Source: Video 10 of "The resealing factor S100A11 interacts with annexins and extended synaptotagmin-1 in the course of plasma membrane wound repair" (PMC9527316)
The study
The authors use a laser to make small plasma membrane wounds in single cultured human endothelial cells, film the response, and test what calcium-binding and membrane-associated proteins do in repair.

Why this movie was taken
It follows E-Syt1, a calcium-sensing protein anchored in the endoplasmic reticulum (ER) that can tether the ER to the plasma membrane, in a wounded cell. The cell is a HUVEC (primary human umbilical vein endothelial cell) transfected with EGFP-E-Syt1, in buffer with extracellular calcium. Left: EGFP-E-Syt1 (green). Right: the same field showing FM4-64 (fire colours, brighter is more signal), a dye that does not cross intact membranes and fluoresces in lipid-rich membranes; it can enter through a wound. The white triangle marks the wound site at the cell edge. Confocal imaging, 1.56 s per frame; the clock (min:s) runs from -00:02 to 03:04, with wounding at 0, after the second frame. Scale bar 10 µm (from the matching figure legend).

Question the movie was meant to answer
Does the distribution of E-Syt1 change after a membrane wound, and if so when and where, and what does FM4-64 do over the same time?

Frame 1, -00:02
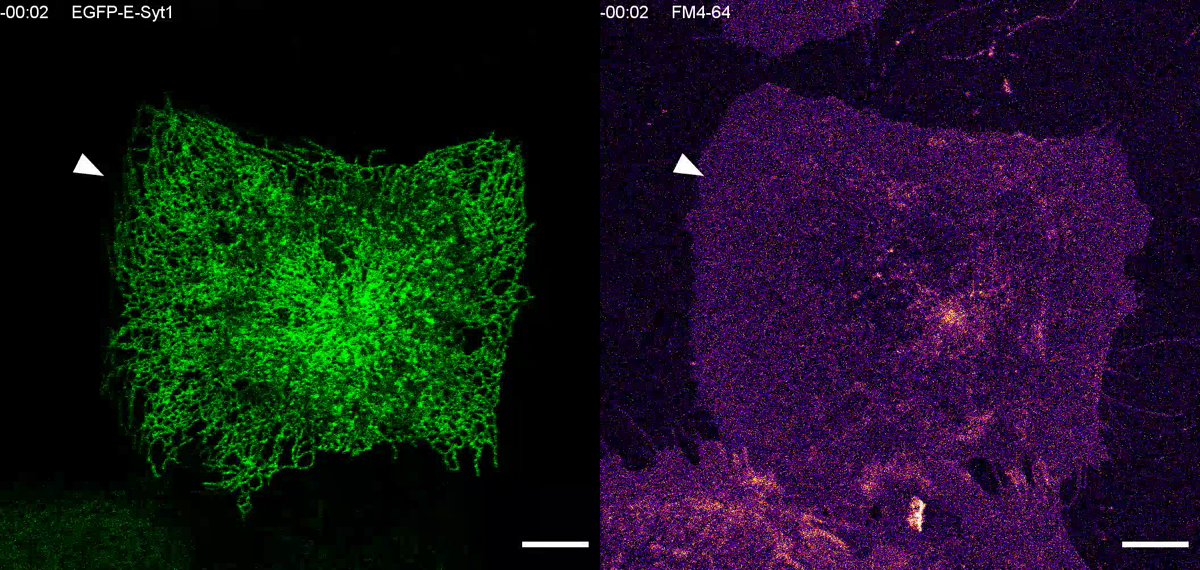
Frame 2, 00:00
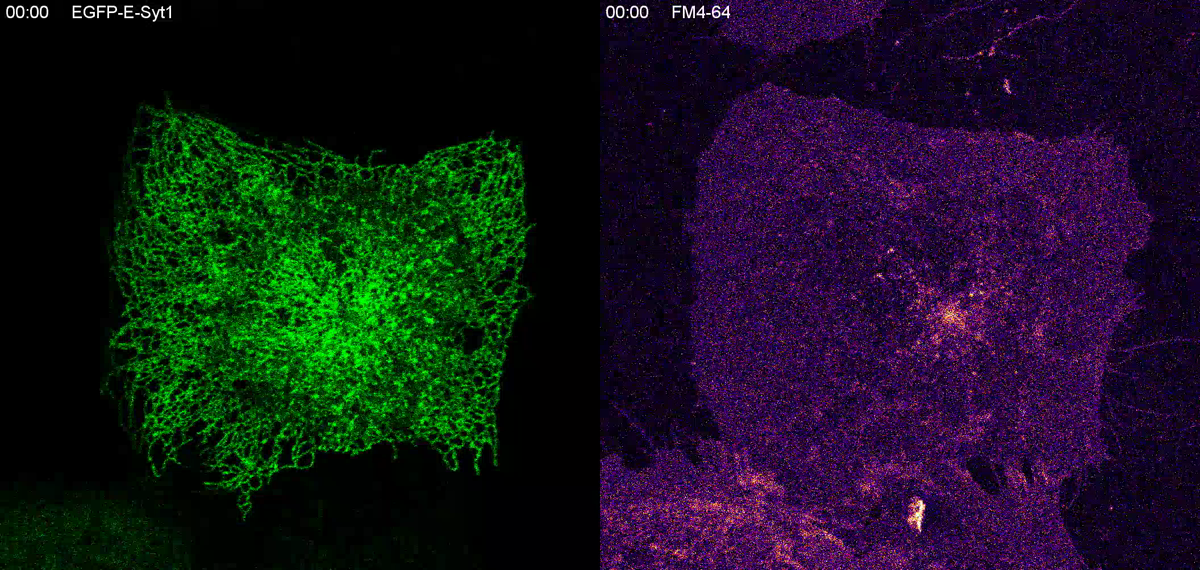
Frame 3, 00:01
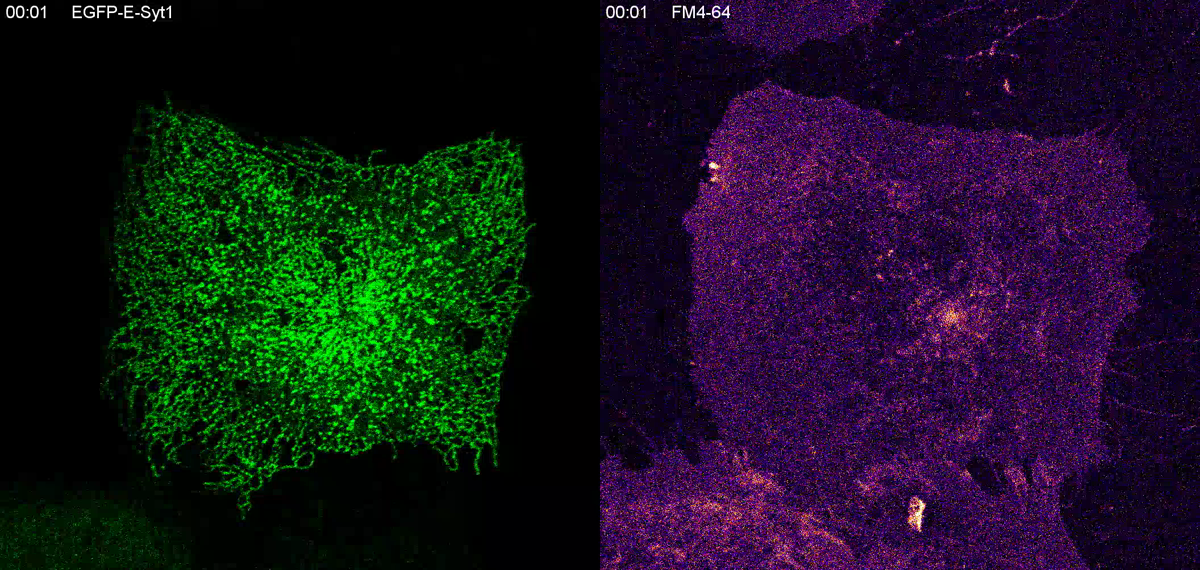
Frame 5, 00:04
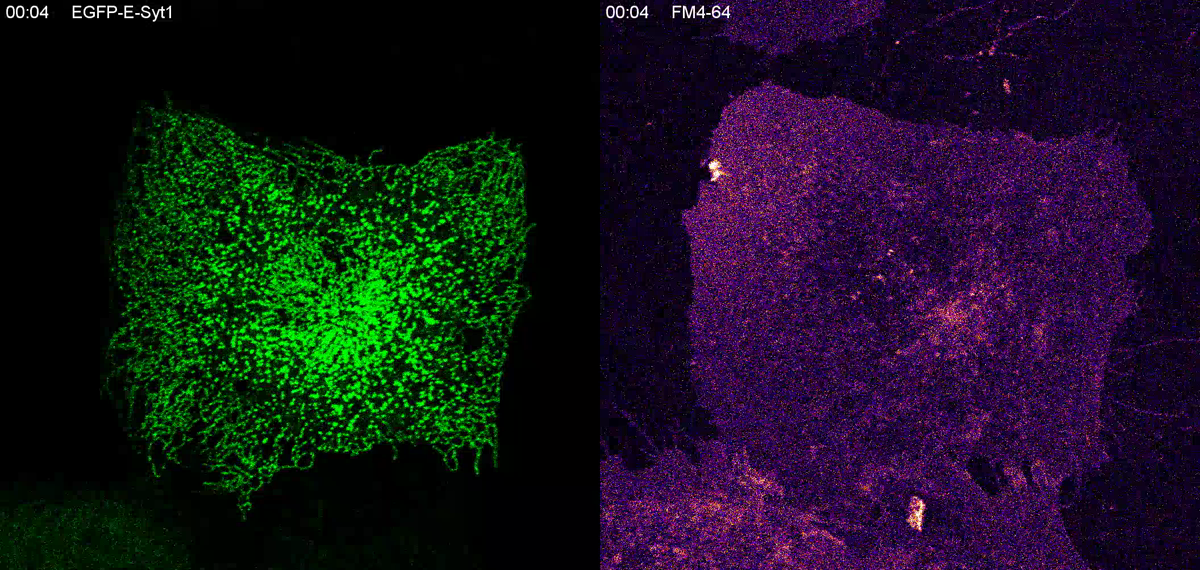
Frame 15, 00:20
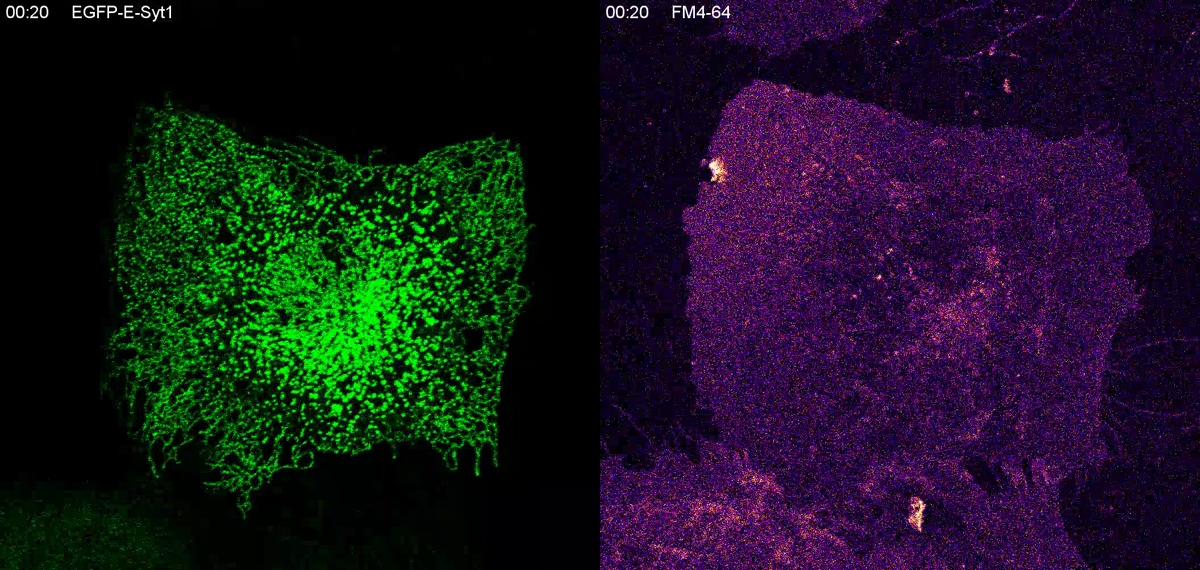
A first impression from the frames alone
E-Syt1 switches across about 60 µm within one frame, faster than buffered calcium diffusion would normally allow. Between 00:00 and 00:01 E-Syt1 goes from continuous tubules to puncta across almost the whole cell. The cell is roughly 60 µm wide by the scale bar. The frame interval is 1.56 s, so the trigger travelled at about 40 µm/s or faster. Established knowledge: cytosolic calcium diffusion is slowed by buffers, and passive spread over tens of micrometres normally takes many seconds. Inference: the trigger is probably a regenerative calcium wave with ER release, calcium influx large enough to saturate buffers, or something other than calcium diffusion (depolarisation, a pressure or osmotic pulse from the laser). FM4-64 haze lags far behind, so the dye does not trace this trigger.

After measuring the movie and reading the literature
Wound signal crosses endothelial cell in seconds
In one laser-wounded human endothelial cell, an ER calcium-sensing protein began gathering into spots across most of the cell within one 1.56 s frame; a second cell took two frames, and in both the change was only partly complete at first, so its trigger is fast but an unusual mechanism is not shown.

What cannot be tested comes first. No calcium was imaged, the pause between laser and scan is not stated, and no E-Syt1 movie exists without calcium, with stores blocked or with a harmless pulse. The cause is therefore inferred. The sample is two wounded cells.

E-Syt1 sits in the ER and can bind the plasma membrane when calcium rises. In Video 10 it goes from network to spots after the wound. No tile changes beyond noise before it; in the first frame after, 85% of 202 tiles do, including 83% at 50-60 µm and 55% beyond. Drift does not explain this. But the change has only begun: median 41%, 74% and 86% of its plateau over three frames, with 65% near the wound and 26% at the far margin at first. So a near-whole-cell start within one frame is seen in 1 of 2 cells, and a finished switch in 0 of 2. In Video 11, 72% of tiles had changed after one frame and 99% after two, with little at 50-60 µm in the first; an unwounded neighbour stayed flat over those frames. The outward gradient holds apart from scan row in Video 10 only; in Video 11 it does not separate from scan order.

Does this outrun buffered diffusion? Undecided. A speed of 40 µm/s assumes no laser pause. In my model, with assumed parameters, 1 of 9 sets reached 50 µm within one frame, 6 of 9 within two, and none reached 60 µm within one. That counts against plain diffusion in Video 10 unless the pause is about half a second or influx is larger. Published MCF7 values would be slower still. A store-amplified wave is nearly as likely.

Triggers without calcium are unlikely, on the authors' stills: with EGTA the network is intact at 3.12 s (one cell), and the ER-anchored mutant lacking C2C forms no spots. The EGTA cell shows coarse clusters at 60.84 s, and a cytosolic mutant also makes spots, so what the spots are remains open, ER fission included.

FM4-64 rises near the wound in the same first frame and hardly beyond 30 µm. ANXA1 in Video 6 flashes only near the wound by eye, which does not support a cell-wide response for that protein.

The paper reports the rapid spots, their need for influx, and a 1.56 s image (Fig. 6A), but in what I read does not time or map the spread. Laser-evoked calcium waves crossing a cell are known. What is left as new is a timing map in two cells: modest interest.

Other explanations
1) Regenerative, store-amplified wave started by influx: about 0.40. For: onset at 60 µm outruns all 9 model sets; HUVEC chains carry Ca2+ signals at about 17 µm/s, though that is itself slower than needed. Against: no evidence of store release; the gradient in Video 10 is also what diffusion gives. EGTA does not exclude it. 2) Store Ca2+ released by the laser alone: about 0.05. Against: EGTA image at 3.12 s. 3) Pressure, osmotic, heat or depolarisation pulse without Ca2+: about 0.03. Against: EGTA image and ΔC2C; both are stills the authors chose, not movies I could measure. 4) Focus, drift or bleaching: about 0.02; drift 0.4 px or less, neighbour in Video 11 flat at frames 3-6; but the green mean falls near the wound, so those tiles are less safe. 5) Separate question, what the spots are: ER fission and not ER-PM tethering, about 0.3. For: reversible ER fission is known in neurons (PMC2668765, abstract only); coarse clusters appear in the EGTA cell at 60.84 s. Against: ΔC2C forms none. The cytosolic ΔTM mutant also makes bright spots, so spots need not mean ER moved.

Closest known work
Nearest: PMC9527316 (source, opened): same cells, same rapid puncta, same need for Ca2+ influx. Left as new: only the timing map (onset beyond 50 µm within one frame in 1 of 2 cells, completion over about three frames). PMC2324058 (opened, passages): femtosecond-laser Ca2+ wave spreading radially over a COS cell and slowing with distance, velocity axis to 20 µm/s over 25 µm; no E-Syt1. PMC7895973 (opened, passages): GCaMP6s after laser wounding of MCF7 at 2 frames/s; limited penetration, effective D about 27 µm²/s; no E-Syt1. PMC3531288 (opened, passages): HUVEC chains, about 17 µm/s, mechanical start, cell to cell. PMC6408583 (opened, passages): E-syt1 puncta on Ca2+ re-entry, not on store depletion, over tens of seconds; it cites Giordano 2013 and Idevall-Hagren 2015, which I did not open. PMC2668765 (not opened, abstract seen): ER fission in neurons.

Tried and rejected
Completed switch within one frame: rejected, 0 of 2 cells (median 41% of plateau in Video 10). Outward gradient as a repeat: withdrawn for Video 11, where scan row explains it as well. Diffusion as clearly sufficient: withdrawn, since 1 of 9 parameter sets reaches 50 µm and 0 of 9 reach 60 µm within one frame. 'FM4-64 lags far behind': reworded, its near-wound rise is also in frame 3. Automatic mask in Video 11 swallowed neighbours; redone with a hand polygon. mApple-S100A11 falls to 0.83 at 40-50 µm by frame 4, neighbour 0.95 or above: suggestive, but confounded by leak and bleaching. ANXA1 (Video 6), by eye: wound-local flash in frame 3 and no evident far puncta; this does not support a cell-wide response for that sensor, in another cell type (EA.hy926). Front speed not fitted: one post-wound frame, raster time, unknown ablation pause.

